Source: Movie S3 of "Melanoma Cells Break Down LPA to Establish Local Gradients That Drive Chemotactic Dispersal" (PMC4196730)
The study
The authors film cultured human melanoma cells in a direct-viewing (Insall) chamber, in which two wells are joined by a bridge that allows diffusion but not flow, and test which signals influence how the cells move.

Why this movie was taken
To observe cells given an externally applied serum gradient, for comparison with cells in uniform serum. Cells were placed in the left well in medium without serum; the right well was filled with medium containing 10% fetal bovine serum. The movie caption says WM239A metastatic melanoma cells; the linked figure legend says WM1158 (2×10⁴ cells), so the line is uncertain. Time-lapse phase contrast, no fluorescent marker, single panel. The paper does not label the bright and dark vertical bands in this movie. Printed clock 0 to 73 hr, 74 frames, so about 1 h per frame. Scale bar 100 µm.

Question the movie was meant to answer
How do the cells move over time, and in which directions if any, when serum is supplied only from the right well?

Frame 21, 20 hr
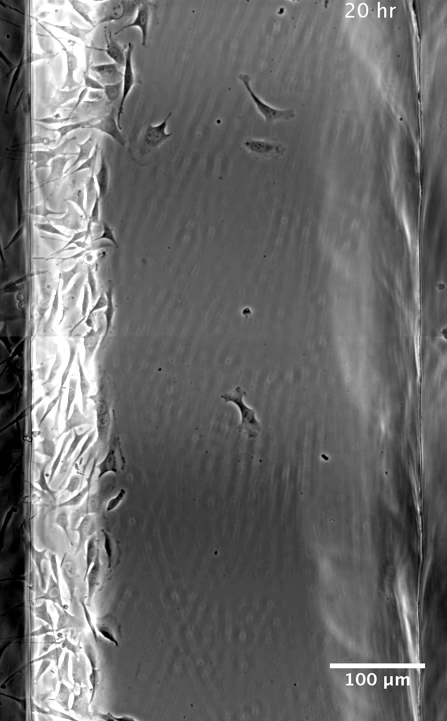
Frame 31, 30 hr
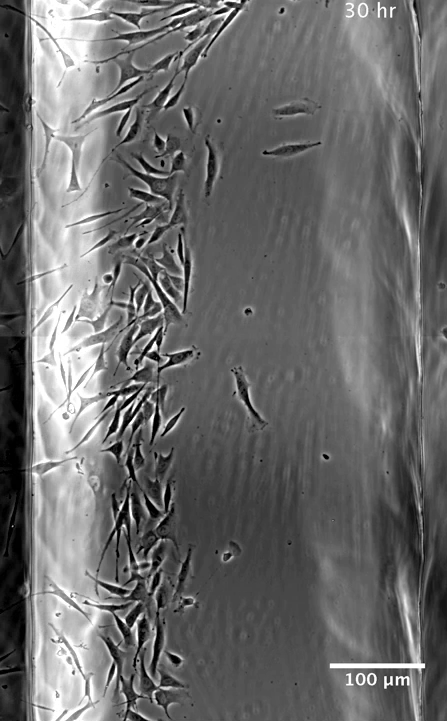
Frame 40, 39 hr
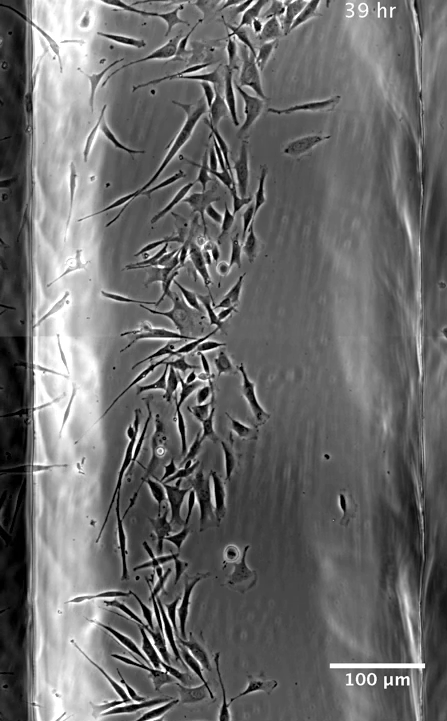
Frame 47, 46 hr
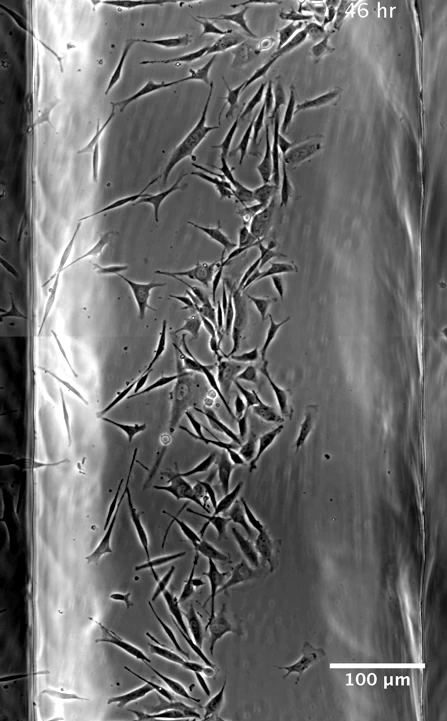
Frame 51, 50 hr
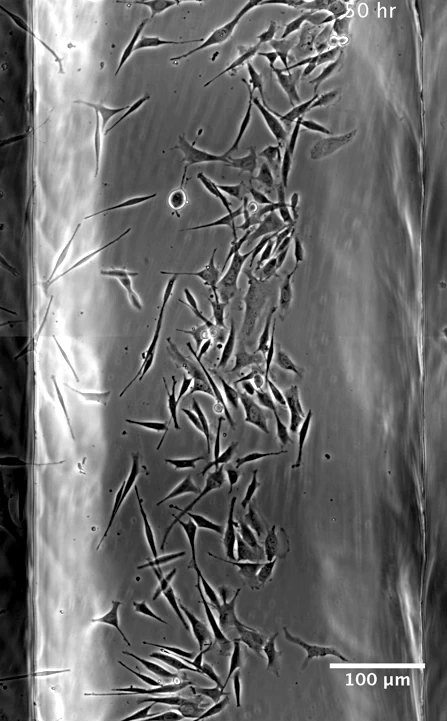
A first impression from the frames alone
A compact travelling band forms and empties its own rear, although serum is supplied only from the far well. Seen: cells pack the first ~85 µm at 20 hr. By 30 hr the densest cells are at the front and the strip behind is sparse, and this persists for 20 h or more. Established: random spreading from a crowded source should leave the highest density near the source. Inference: cells steepen an attractant gradient at the band by breaking it down, so the imposed gradient is not the main guide. Serum and open space lie in the same direction, so this movie alone cannot prove it.

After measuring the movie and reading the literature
Melanoma cells advance as a self-emptying band
In one movie, crowded melanoma cells cross a bridge as a dense moving band that leaves few cells behind, and a similar band forms when serum is on both sides, which fits the published idea that the cells make their own gradient by using up an attractant.

First, what is missing: attractant was not measured, breakdown was not blocked, and my test of whether front cells are better directed than rear cells failed its own check. The band is seen; its cause is inferred.

Melanoma cells from a serum-free well crowd onto the near edge of the bridge, then cross it as a band that leaves few cells behind. The coverage peak moves from 67 µm at 20 h to 117, 176 and 234 µm at 30, 40 and 50 h, while coverage of the first 50 µm falls from 0.38 to 0.09. The bright strip hides cells, so I compared fixed positions: coverage 80-110 µm from the edge fell between 30 and 50 h in 4 of 4 row bands. 'Compact' fits only about 25-35 h, because the width then grows from about 90 to 177 µm.

Serum lies ahead of the cells, so this single movie cannot say what guides them. The one long control with serum on both sides forms a similar band, so a band needs no imposed difference. In the one field with an LPA receptor blocker, no band forms, while the paired vehicle field shows a looser one. The paper shows that these cells deplete LPA from serum. A gradient made by the cells is the likeliest cause.

Several results cut against a stronger claim. Cells spread on a bridge do go toward applied serum, and dispersal is weaker in the panel drawn with serum on the cell side. In the uniform-serum control the near edge partly refills, 0.11 at 40 h to 0.24 at 70 h. Flux estimates find no front advantage inside the band, though they are weak. Three isolated cells ahead of the band averaged about 0-2 µm/h, but two moved net toward serum, and one runner went about 120 µm toward serum before turning back. So 'the imposed gradient is not the main guide' is unproven here. Loss of supply from the hidden well may also thin the rear.

Figure 1G sets this movie beside the control and the text draws the depletion conclusion. The nearest paper, Ferguson 2016, models melanoma profiles from this study in uniform serum with the same mechanism; Tweedy 2016 shows the dense guided front in Dictyostelium. What remains new is only the profile of this one movie. The finding is real, its explanation likely, and already known.

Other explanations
1. Imposed serum gradient alone moves a cohort. For: S5 vehicle tracks, Fig 2E, Fig 1F. Against: a band without any imposed gradient in 1 of 1 long control (S1). About 15% for S3.

2. Random spreading or contact inhibition. For: touching cells, open space ahead; Ferguson 2016 finds evidence for overcrowding. Against: random spreading keeps density highest at the source (established), while the peak moves; the Ki16425 field does not spread; the paper argues against contact steering from Movie S2 and Fig S1. Under 5% as sole cause.

3. Emptying of the source well plus any rightward drift. Untested: the left well is barely in view. About 30% as a contributor to the sparse rear.

4. Growth or survival better nearer serum. Coverage beyond 60 µm keeps rising, so division may feed the band, but S1 has no serum difference. About 5% as main cause.

5. Imaging artefact of the bright strip. It lowers detection, but fixed-position and evenly lit measurements keep the effect. Rejected.

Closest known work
Nearest: PMC5095226, Ferguson 2016 (opened in passages). It gives density profiles of melanoma cells from this study in uniform 10% FBS. Self-generated-gradient models, with overcrowding selected as best, fit better than diffusion, and receptor saturation reproduces the peaked front. Same kind of band and same explanation. Left as new: only the measured profile of the imposed-gradient movie.

PMC4794234, Tweedy 2016 (opened in passages): denser guided leading wave, undirected cells behind, and breakdown reshaping imposed gradients in Insall chambers. Differs: Dictyostelium, folate and cAMP.

PMC4196730 (source, opened in part): same movie, same mechanism.

PMC5665449 (opened in passages): LPP3 breaks down LPA in melanoma cells; high LPA delays migration by saturating receptors.

PMC13692773 (opened): correction stating that Ferguson's 40 h image comes from Fig 1G.

PMC7066204, PMC5824962, PMC13061319: seen in search only.

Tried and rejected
Automatic tracking by position in the band failed its positive control: about 0.1 µm/h at a front that advances about 7 µm/h, from fixed texture and neighbour swaps. No bias claim uses it. Flux/density velocities are kept only as weak evidence, including where they went against my reading. The centroid tracker put both upper isolated cells on one cell, so positions were read by eye. Texture threshold 0.09 picked up fringes and was replaced. My first version said isolated cells are 'almost unguided'; I withdrew that because the runner and 2 of 3 isolated cells moved toward serum.

